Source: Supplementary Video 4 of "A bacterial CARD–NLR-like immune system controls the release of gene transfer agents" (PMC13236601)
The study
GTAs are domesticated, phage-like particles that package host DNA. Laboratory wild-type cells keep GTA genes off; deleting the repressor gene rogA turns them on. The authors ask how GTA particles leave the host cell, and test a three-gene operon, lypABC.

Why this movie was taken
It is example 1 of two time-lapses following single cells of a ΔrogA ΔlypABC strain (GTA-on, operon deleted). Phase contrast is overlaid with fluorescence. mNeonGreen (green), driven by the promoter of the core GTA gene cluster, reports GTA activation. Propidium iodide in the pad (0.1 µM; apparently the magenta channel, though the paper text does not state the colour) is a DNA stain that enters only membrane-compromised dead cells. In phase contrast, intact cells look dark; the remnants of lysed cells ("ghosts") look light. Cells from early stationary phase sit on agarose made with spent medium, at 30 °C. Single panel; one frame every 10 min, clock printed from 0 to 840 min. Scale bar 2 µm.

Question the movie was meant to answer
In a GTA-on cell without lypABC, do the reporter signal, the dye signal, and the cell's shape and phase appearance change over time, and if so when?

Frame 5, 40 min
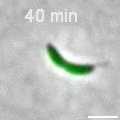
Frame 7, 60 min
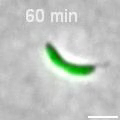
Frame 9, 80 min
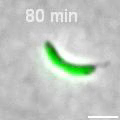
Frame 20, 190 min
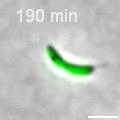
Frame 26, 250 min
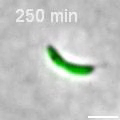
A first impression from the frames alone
The cell contracts abruptly at 110–120 min but does not lyse, as if the terminal step had started without rupture. In the frames, the cell elongates until 110 min, then within one 10-min interval both poles draw in, by about a tenth of cell length in total. The cell stays slimmer, dense and reporter-filled for about seven more hours. Wall remodelling is too slow for this, so loss of turgor or wall tension is the likely cause (inference). The notes report similar shortening in lypABC+ companion cells as they lyse. A holin-like or energy-collapse step independent of lypABC may therefore fire on schedule, leaving the operon to convert it into rupture. The lesion, if any, must exclude propidium iodide and retain mNeonGreen.

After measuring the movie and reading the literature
Dying cells shrink suddenly before they burst
In all seven filmed bacteria making gene transfer particles, the cell shortened while still holding its contents; the four with lypABC lost a green marker protein 10-30 minutes later, while the three without it stayed dark and unburst for hours.

What could not be tested comes first. No GTA-off movie exists, and nothing here measures voltage, potassium, pressure or viability. So cause and mechanism stay open.

When Caulobacter turns on its gene transfer agents, the cell dies. The paper shows that LypABC opens the cell, and that without it cells die unopened, judged by propidium uptake hours later. Does an earlier visible event mark the terminal step?

The event is real. The main cell lengthens to 4.31 µm, loses 11% of its length between 110 and 120 min, about 26 times the noise, and never regrows. Drift, focus, threshold and overlay do not explain it. That it also becomes slimmer is below resolution. Reporter is concentrated rather than lost.

It repeats in 3 of 3 ΔlypABC cells without lysis. The two in Video 5 contract 40 min apart on one pad, which rules out a pad-wide osmotic change. In 4 of 4 lypABC+ cells, shortening of 4-10% is seen while the reporter is full and the cell dark; reporter is gone 10-30 min later. Three of these steps are small, and the weakest, Video 3's upper cell, is missed by one of two green thresholds at its first step but not before its reporter is lost.

One measurement narrows the first reader's claim. Propidium is cleanly excluded after contraction only in the main cell. In Video 5 a faint signal is already present by 90 min. It rises with the reporter, before contraction in the upper cell, and does not step at contraction, so bleed-through is likely but unproven.

The paper already names 'cell pole contraction' in both strains, so contraction itself is not a discovery. What I did not find in its text or in Figs. 1, 3, Extended Data Fig. 1 or Supplementary Fig. 1 is its size, abruptness and permanence, and the order: the paper lists reporter loss before contraction; the frames show contraction beginning first.

The best reading is a LypABC-independent loss of wall tension, followed by LypABC-dependent release. It resembles the irreversible condensation of antibiotic-treated E. coli more closely than lambda's holin step seconds before lysis. A dedicated holin-like protein is possible, but energy failure after genome digestion fits at least as well. 'On schedule' is unsupported: delays run from about 30 to 110 min.

Imaging every 10-30 s with a voltage dye, in both strains and GTA-off cells, with hyperosmotic shock after contraction, would decide it: cells without turgor should barely shorten further.

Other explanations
1. Focus, tilt or drift (about 2%): background static, edges sharper, both ends move in.
2. Pad-wide osmotic change (about 3%): Video 5's lower cell contracts at 50-60 min while the upper grows until 90.
3. Green-overlay artefact of the phase outline (about 2%): red, blue and green lengths agree.
4. Protein leak through a large lesion: against it, total mNeonGreen is not lost at contraction in 3 of 3 ΔlypABC cells. A small-solute leak is part of the best explanation; slight PI entry in Video 5 is unresolved.
5. Plasmolysis only (about 15%): the main cell's stalk end seems to move with the pole, but the edge is faint and Video 5 is unclear. Tomograms show intact inner membranes in ΔlypABC, but cells were not staged.
6. Energy failure after host genome digestion, not a dedicated protein: a plateau in reporter precedes contraction in several cells, also explicable by scaling or promoter shut-off. Untested; about 50% as trigger.
7. Contraction caused by LypABC: excluded by 3 of 3 deletion cells.
8. Stationary-phase or light-induced death unrelated to GTAs (about 10%): needs GTA-off cells, not available; wild type shows almost no ghosts or PI.

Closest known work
Nearest for the event: PMC8055701 (passages opened). Antibiotic-treated E. coli lose turgor, shorten and stop elongating irreversibly (cytoplasmic condensation). Differs: drug trigger and outflow of contents; here GTA-on cells, mNeonGreen retained.
PMC13236601 (source, opened): names pole contraction in both strains; lists mNG loss first in ΔrogA.
PMC10865782 (passages opened): lambda holin permeabilises the membrane; energy loss about 19 s before lysis. Similar two-step logic; a holin is known, and the gap is seconds.
PMC9632790 (passages opened): Caulobacter GTA lysis and PI staining; no contraction in matched passages.
PMC3423380 (search entry only): Rhodobacter GTA lysis. PMC3869158 (abstract only): E. coli releasing GFP yet staying dark, the reverse case.
Left as new: the order in 4 of 4 ΔrogA cells, contraction before reporter loss, and the measured one-step, lasting contraction in 3 of 3 ΔlypABC cells.

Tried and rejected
Focus, drift, splice; threshold and overlay artefacts; pad-wide osmotic change; protein leak at contraction. 'Stays slimmer' rejected as below resolution. A fixed delay after reporter onset is unproven: about 30-110 min, onset unclear in cells already green. 'Excludes propidium' narrowed to the main cell. Lengths of pale ghosts (for example 18.9 px, Video 1, 90 min) are segmentation failures, not used. Video 5 stalk too faint to settle plasmolysis. The PI index in a check is confounded by green, so red/blue values were used instead.

